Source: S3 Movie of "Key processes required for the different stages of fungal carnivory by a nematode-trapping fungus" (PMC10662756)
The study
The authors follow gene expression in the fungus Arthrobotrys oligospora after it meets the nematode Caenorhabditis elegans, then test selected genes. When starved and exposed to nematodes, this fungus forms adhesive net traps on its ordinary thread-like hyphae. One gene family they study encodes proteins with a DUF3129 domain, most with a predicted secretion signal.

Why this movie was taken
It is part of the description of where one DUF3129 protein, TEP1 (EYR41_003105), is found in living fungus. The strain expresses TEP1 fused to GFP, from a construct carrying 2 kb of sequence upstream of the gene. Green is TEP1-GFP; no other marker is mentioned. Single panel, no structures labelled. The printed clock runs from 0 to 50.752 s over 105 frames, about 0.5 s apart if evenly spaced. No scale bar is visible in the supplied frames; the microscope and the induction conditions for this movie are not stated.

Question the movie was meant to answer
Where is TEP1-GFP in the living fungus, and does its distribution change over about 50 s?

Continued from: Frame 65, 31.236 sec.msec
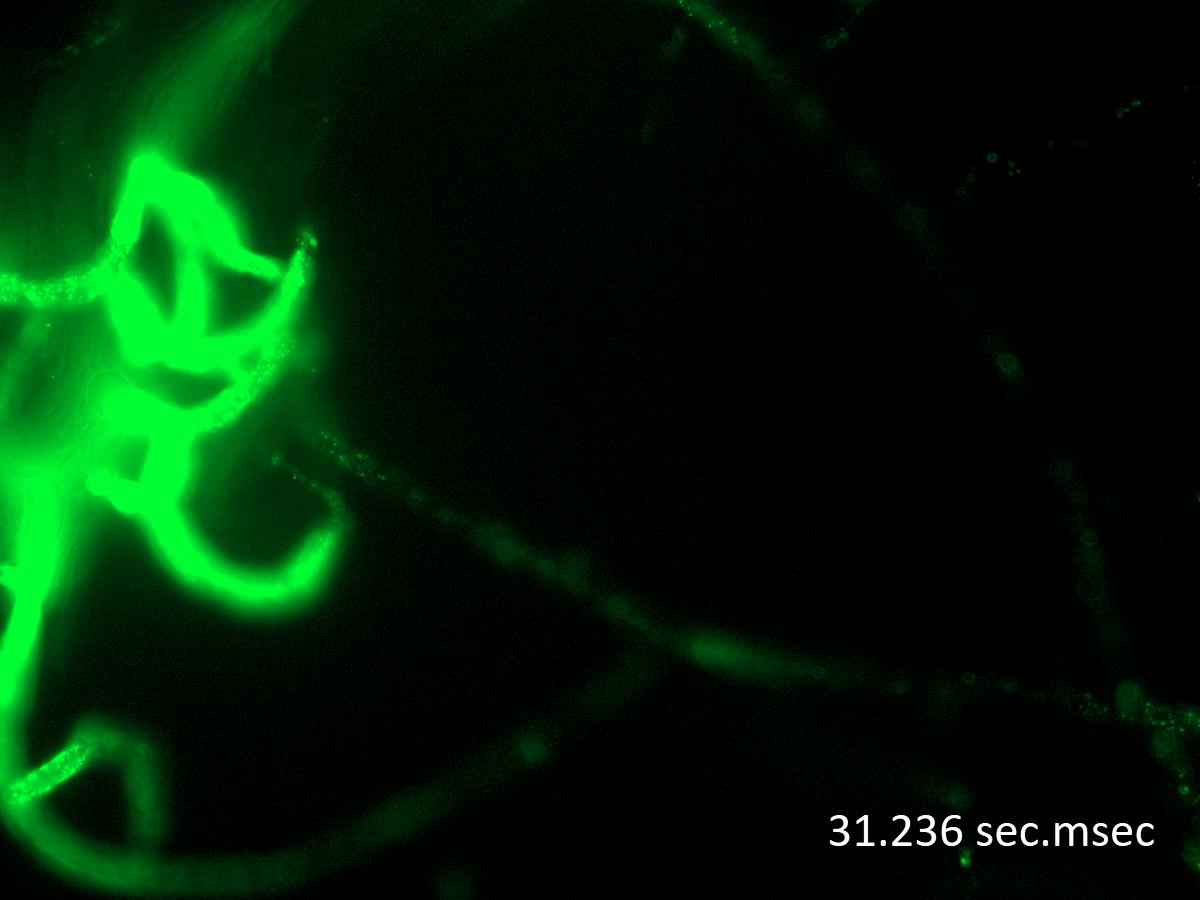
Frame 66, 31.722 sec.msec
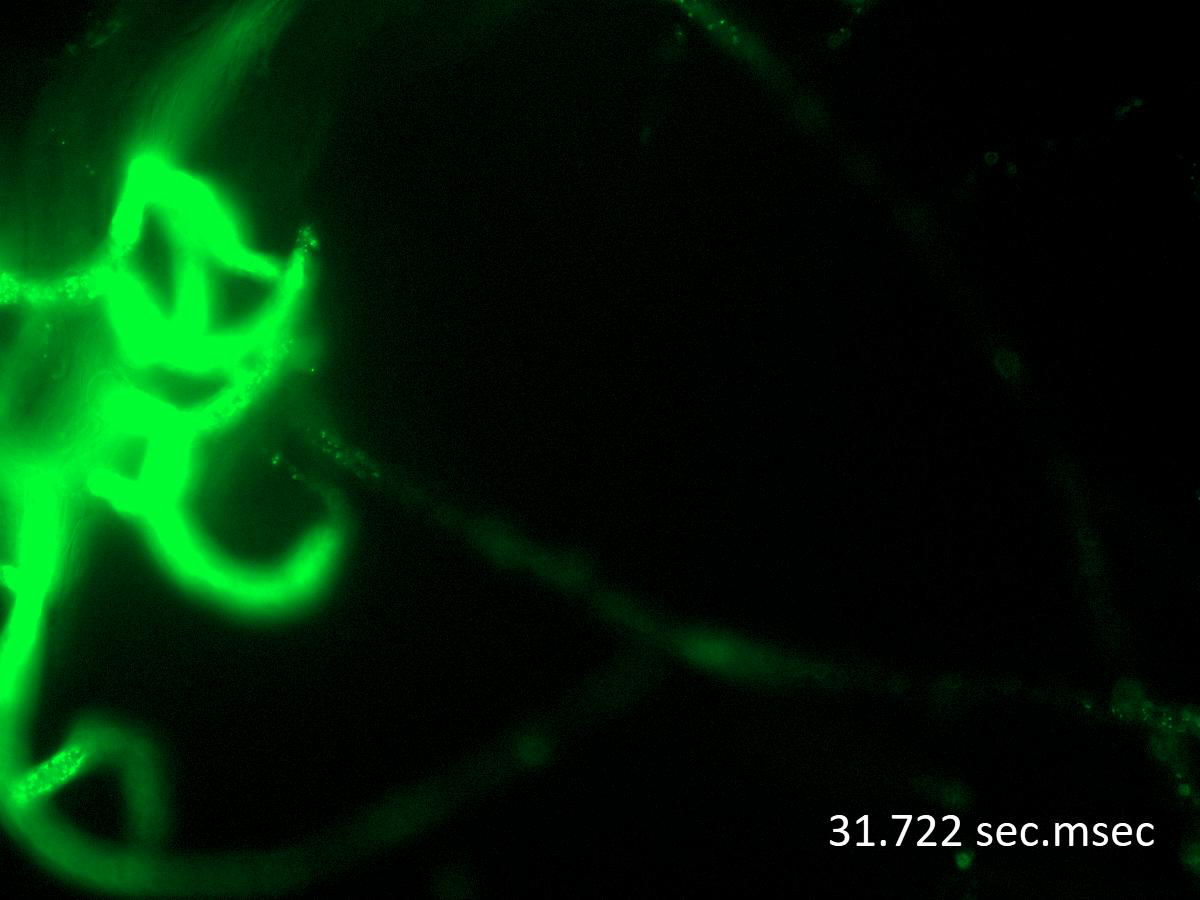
The fungus probably moves little TEP1-GFP in this half second. Focus shifts further in the same direction, so most of the hypha leading to the traps blurs, its dense group stays near its last position, and no transport can be read.

The part of that hypha nearest the traps remains sharp, and some of its puncta now line up along both sides of a dimmer centre. They may lie in thin peripheral cytoplasm around a vacuole, or near the plasma membrane, where a secreted protein would be exported; a single depth cannot separate these.

The outer arm of the upper loops still shows small dark gaps among its puncta at this depth, as it did at earlier ones, perhaps vacuoles or other organelles that exclude TEP1-GFP. Its pattern is therefore not uniform, at least where saturation allows a view.

The round body I described at the end of the lower arm's continuation now resolves into a few bright puncta, so it was probably a defocused cluster.

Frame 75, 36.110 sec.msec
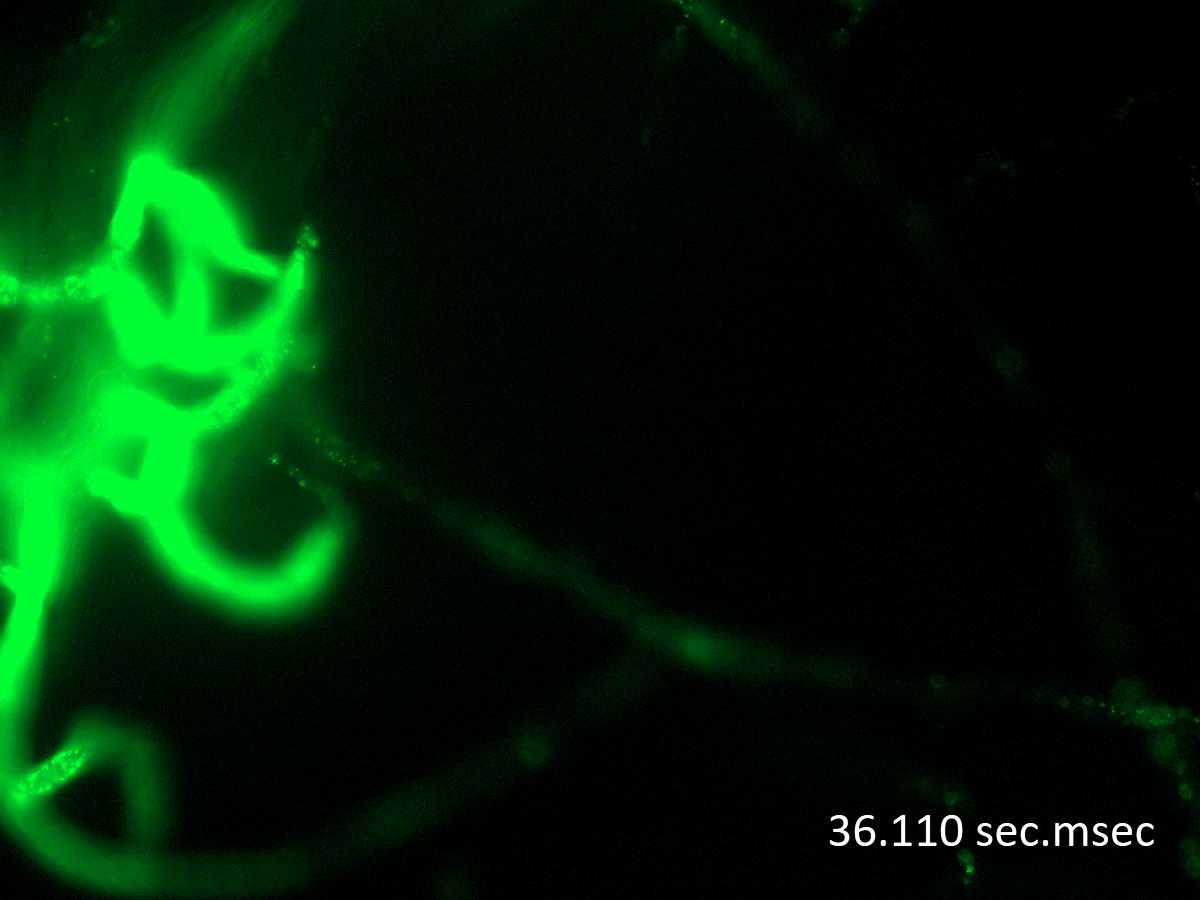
The hypha leading to the traps is still moving TEP1-GFP compartments toward the traps, but more slowly. Focus is now steady enough to compare positions: the dense group's brightest part advances a little under one hyphal width in 4.4 seconds, most of it in the first two seconds, then continues at about half that pace as it nears the fork. A small body well behind it shifts a similar distance and also slows. Near the distant junction, small bodies keep creeping into the same hypha.

Shared movement and shared slowing in separated compartments favour flow through this hypha over motors choosing single vesicles. A fall in the pressure difference or partial blockage at a septal pore could slow it, but neither is visible. The curved hypha's large body stays in place, so the movement is local.

Nearest the traps, the two-sided row of puncta loosens within seconds, which suggests mobile compartments around a vacuole rather than fixed surface deposits, although blur limits this. The traps are mostly blurred at this depth; they keep their shape, and nothing is seen entering them.

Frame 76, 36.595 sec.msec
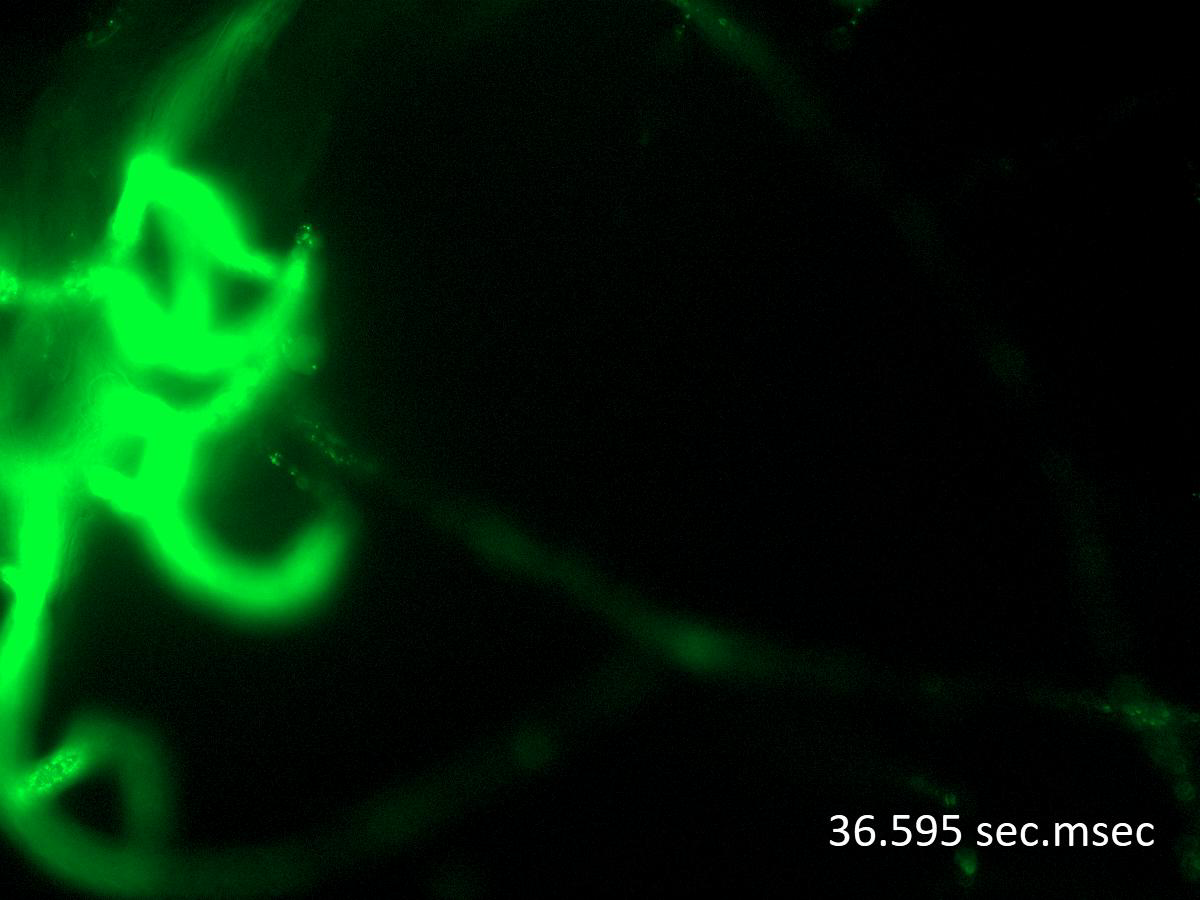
The fungus probably redistributes little TEP1-GFP in this half second. Focus moves again: the thin hyphae and the outer arm of the upper loops blur together, hiding that arm's puncta and dark gaps, while the dense group by the fork stays near its last position. The slowing I described can be neither extended nor reversed from this interval.

The new depth shows more of how the trap is built. At the tip of the upper loops, TEP1-GFP separates into distinct puncta, so this part too holds discrete compartments or surface deposits. Beside the outer arm, a dim rounded outline with one bright point becomes clearer. It may be a trap cell or hypha curving through depth, and the nearby hypha's puncta run roughly toward it, but no connection is visible.

In that hypha, some puncta again appear to flank a dimmer centre, so the loosening I took as mobility may partly have been focus.

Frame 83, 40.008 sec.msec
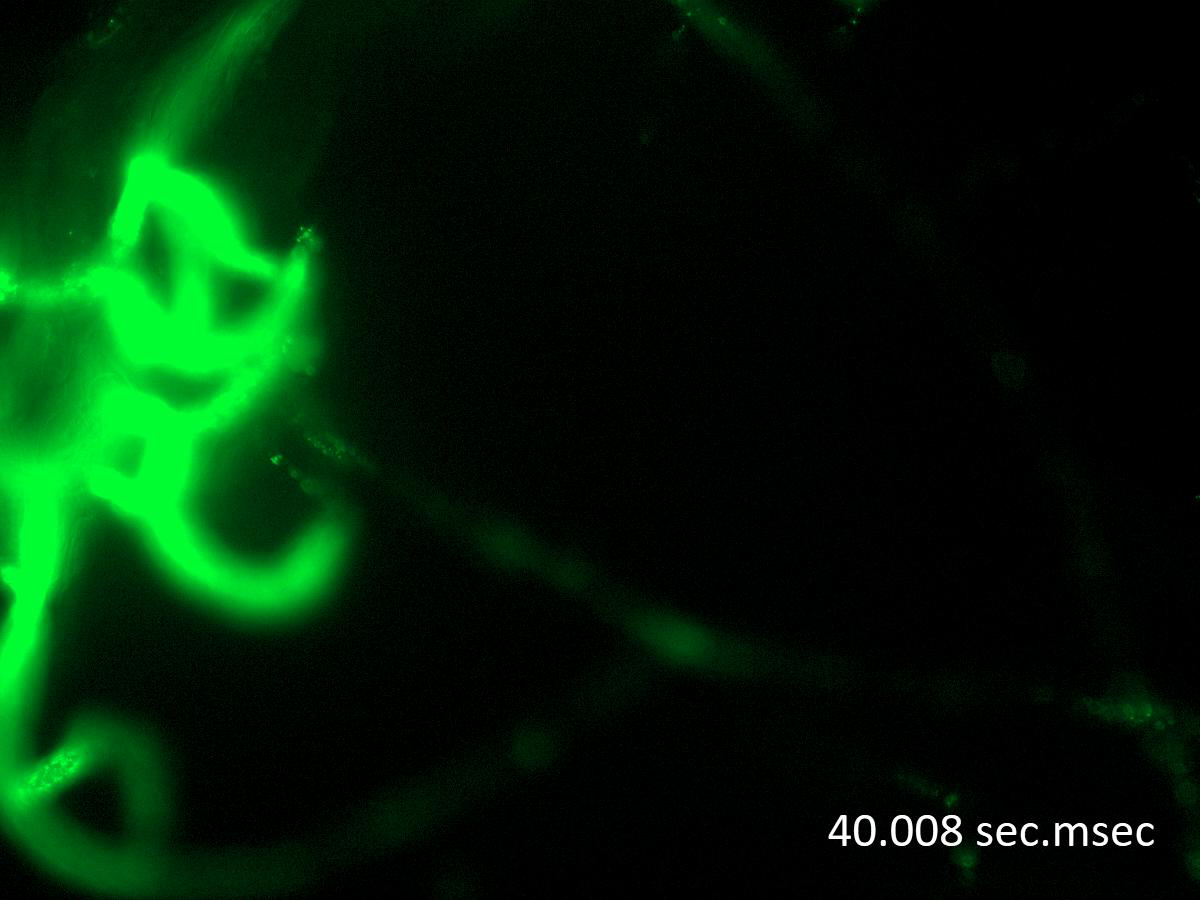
The hypha leading to the traps is still carrying its dense group of TEP1-GFP compartments forward at about the pace it had in the previous few seconds. With focus steadier, the group's brightest part creeps about two-thirds of a hyphal width in 3.4 seconds, slightly faster in the second half. The pace fits slow flow under a small or changing pressure difference, or drag from crowded organelles squeezing past the fork, though neither is visible and blur limits the timing.

The group's leading end now extends past the fork along the trap-side hypha, while the mouth of the curved hypha stays dim and its large body hardly moves. The material is therefore following one route, as expected if the curved hypha draws little flow.

Near the traps, the flanking puncta gather into a tighter cluster, while a bright point beyond the lower arm stays put. That restores some support for mobile compartments there. Puncta at the upper loops' tip also rearrange slightly, in keeping with the local movement seen earlier in other trap parts, but delivery remains unseen.

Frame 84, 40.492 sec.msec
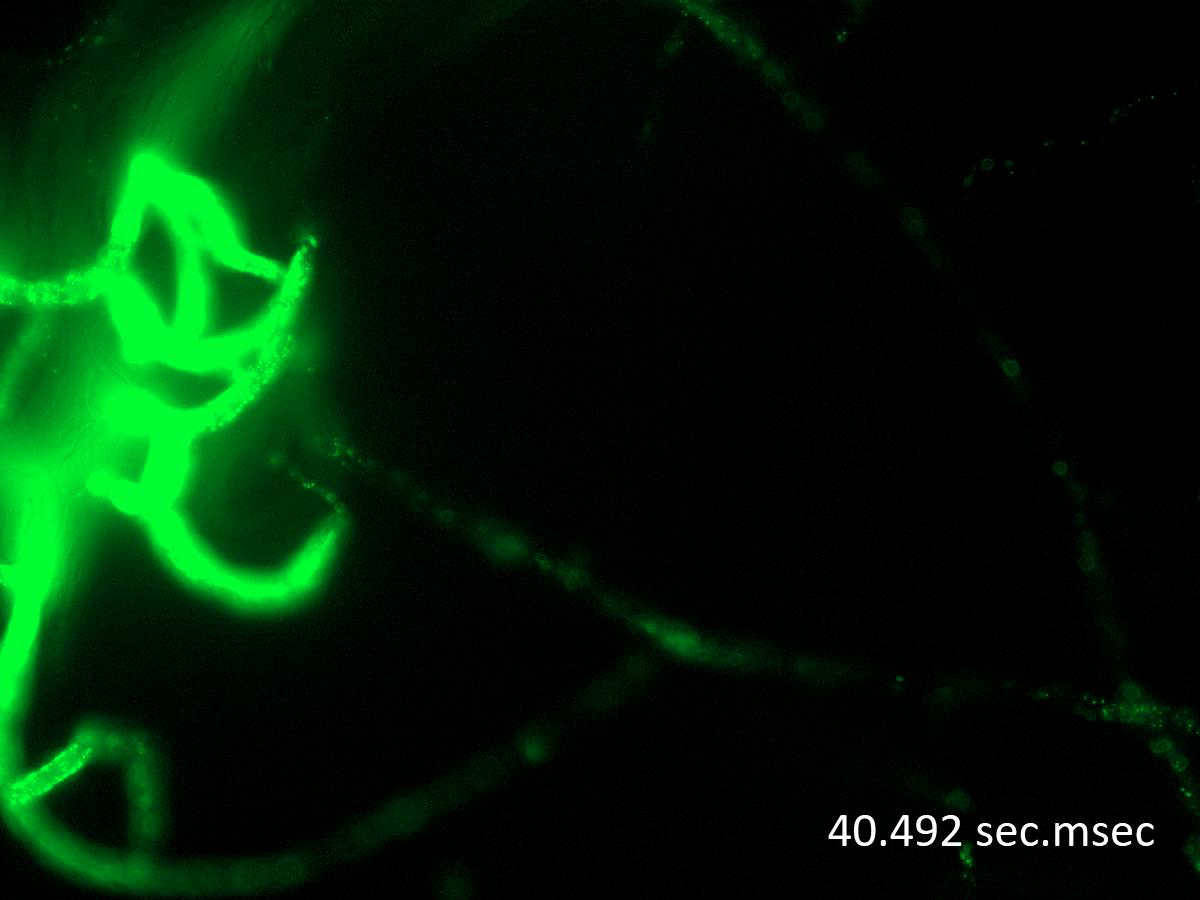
The fungus probably redistributes little TEP1-GFP in this half second. Focus jumps back toward a depth where many hyphae and traps sharpen together, and the dense group stays beside the fork, so no transport can be read.

The lower trap arm now meets its row of puncta almost without a gap, which strengthens the case for a real continuation. However, the continuation looks much thinner and dimmer than the arm, so my idea of the same trap cells simply curling through depth needs tempering. It may be a narrower cell holding less TEP1-GFP, perhaps beyond a septum, or a hypha passing close by; no septum is visible.

Both the outer arm of the upper loops and the thick cell entering those loops carry dense puncta, so discrete TEP1-GFP structures are widespread in or on trap cells.

In a thin distant hypha, a ring lies beside sharp puncta. Compartments lie at different depths even within one hypha, and earlier a lone body beside a distant hypha turned from ring to point and back while focus on its neighbours held. Defocus therefore remains a sufficient explanation, and TEP1-GFP around a vacuole or large endosome is only possible.

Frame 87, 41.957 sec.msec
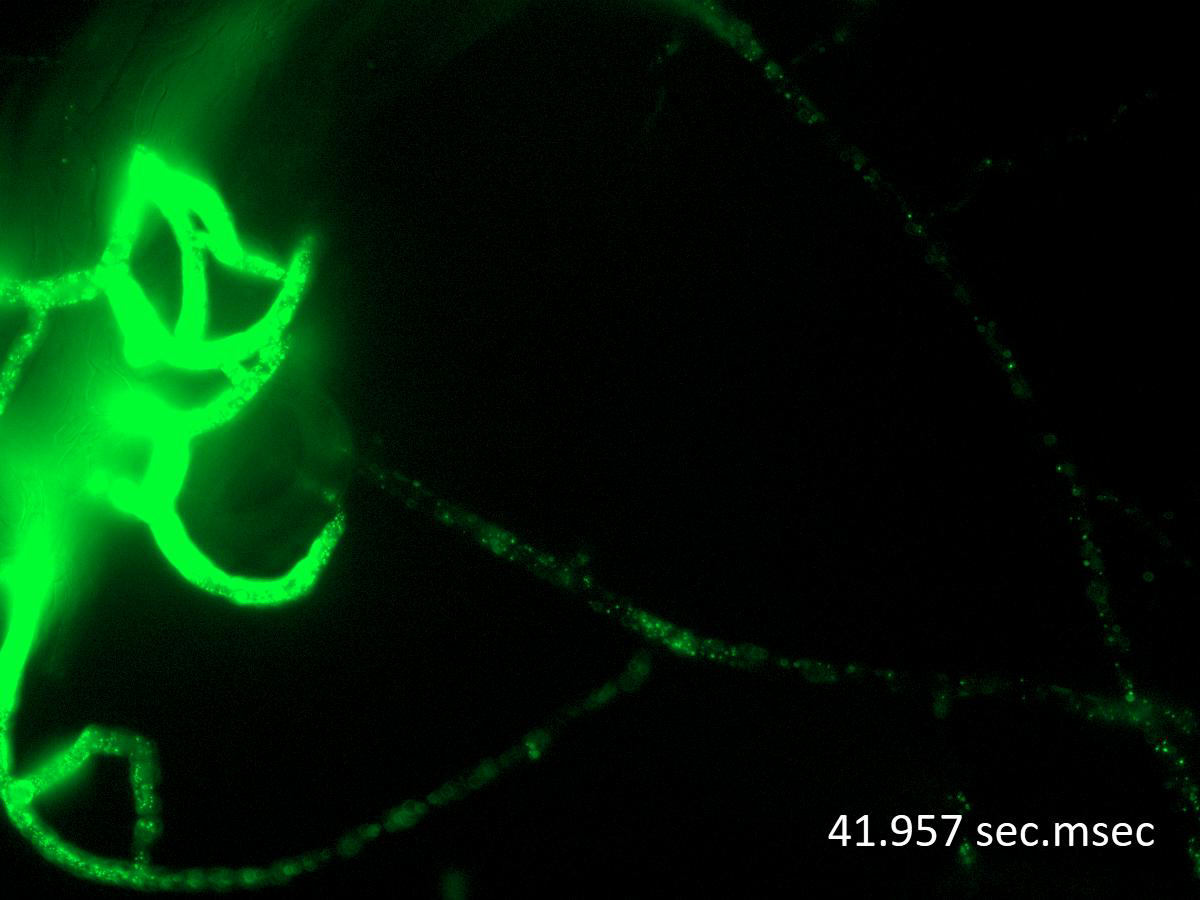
The fungus probably redistributes little TEP1-GFP here: the dense group stays beside the fork, while an abrupt focus change in the last half second brings most hyphae sharp together.

At this depth neighbouring hyphae differ in their compartments. The curved hypha holds a close row of dim, round, mostly filled bodies, whereas the trap-directed hypha carries many small bright puncta. The round bodies are probably vacuoles or large endosomes storing or degrading TEP1-GFP, and their crowding could explain why little moves there.

Toward the small loop, the curved hypha becomes brighter and more punctate, so TEP1-GFP rises near the trap. Both arms of that loop appear to meet this hypha; in this species a trap branch is known to curve back and fuse, but the junctions are not resolved here.

The lower trap arm now shows puncta among small dark gaps, as in the upper loops, perhaps organelles excluding TEP1-GFP. Its continuation blurs as the arm sharpens, so the two lie at different depths.

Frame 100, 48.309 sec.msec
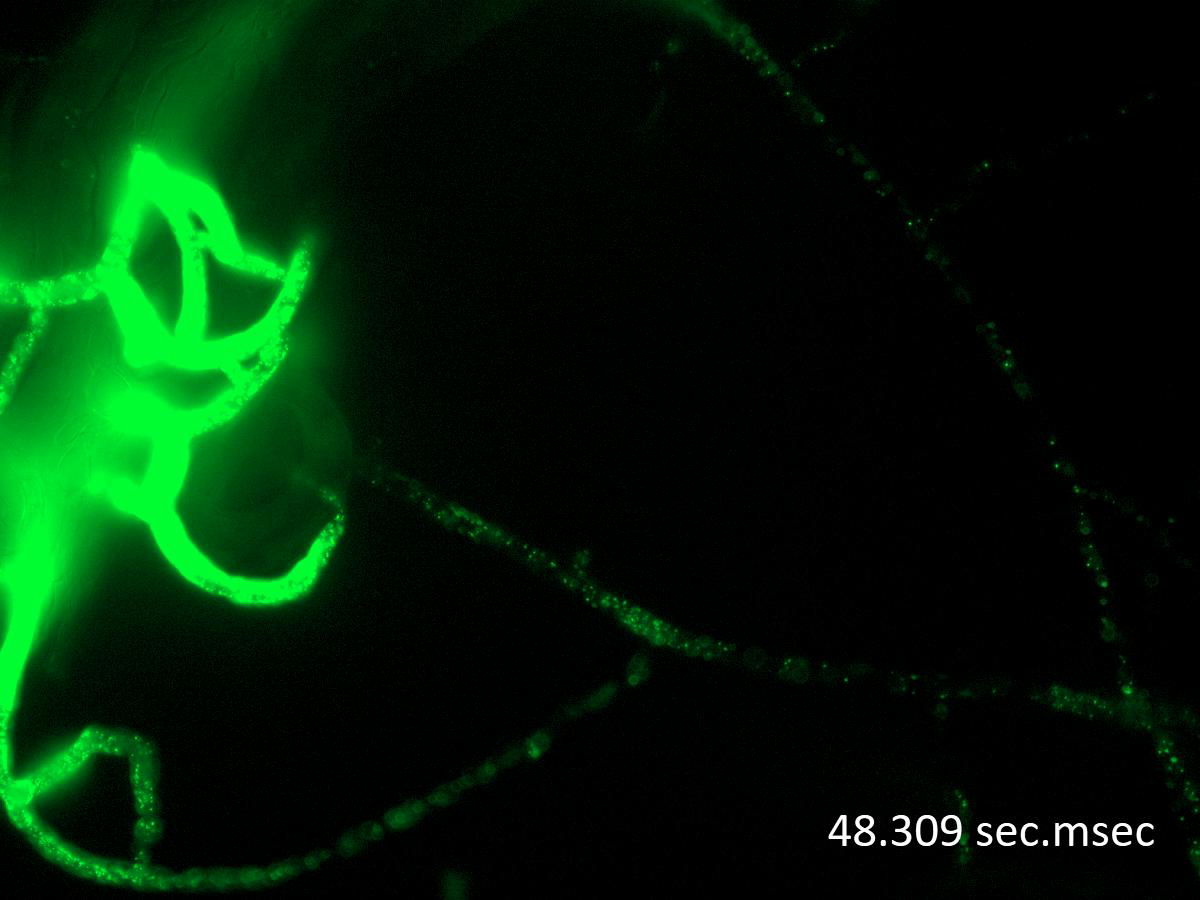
The hypha leading to the traps keeps flowing, and faster after a slow start, moving TEP1-GFP compartments of different sizes together. The dense group's brightest part advances only about a third of a hyphal width in the first two seconds, then about one more, fastest just after the slow phase. Its puncta now fill the sparse gap below the short side branch, joining the group to the row ahead.

A large round body well behind the group advances somewhat less, and an isolated small punctum there goes farther, nearly two hyphal widths. Since large and small compartments all move trapward, the earlier stationary body was probably held up locally, though small ones pass more freely. Farther back, another dense stretch near the hyphal junction also extends trapward, by about as much as the group moves. Pressure-driven flow at an uneven pace fits best, with motors still possible for individual puncta.

The curved hypha's bodies largely stay in place, so the flow still bypasses it. The traps keep their shape and strong signal, and entry remains unseen.

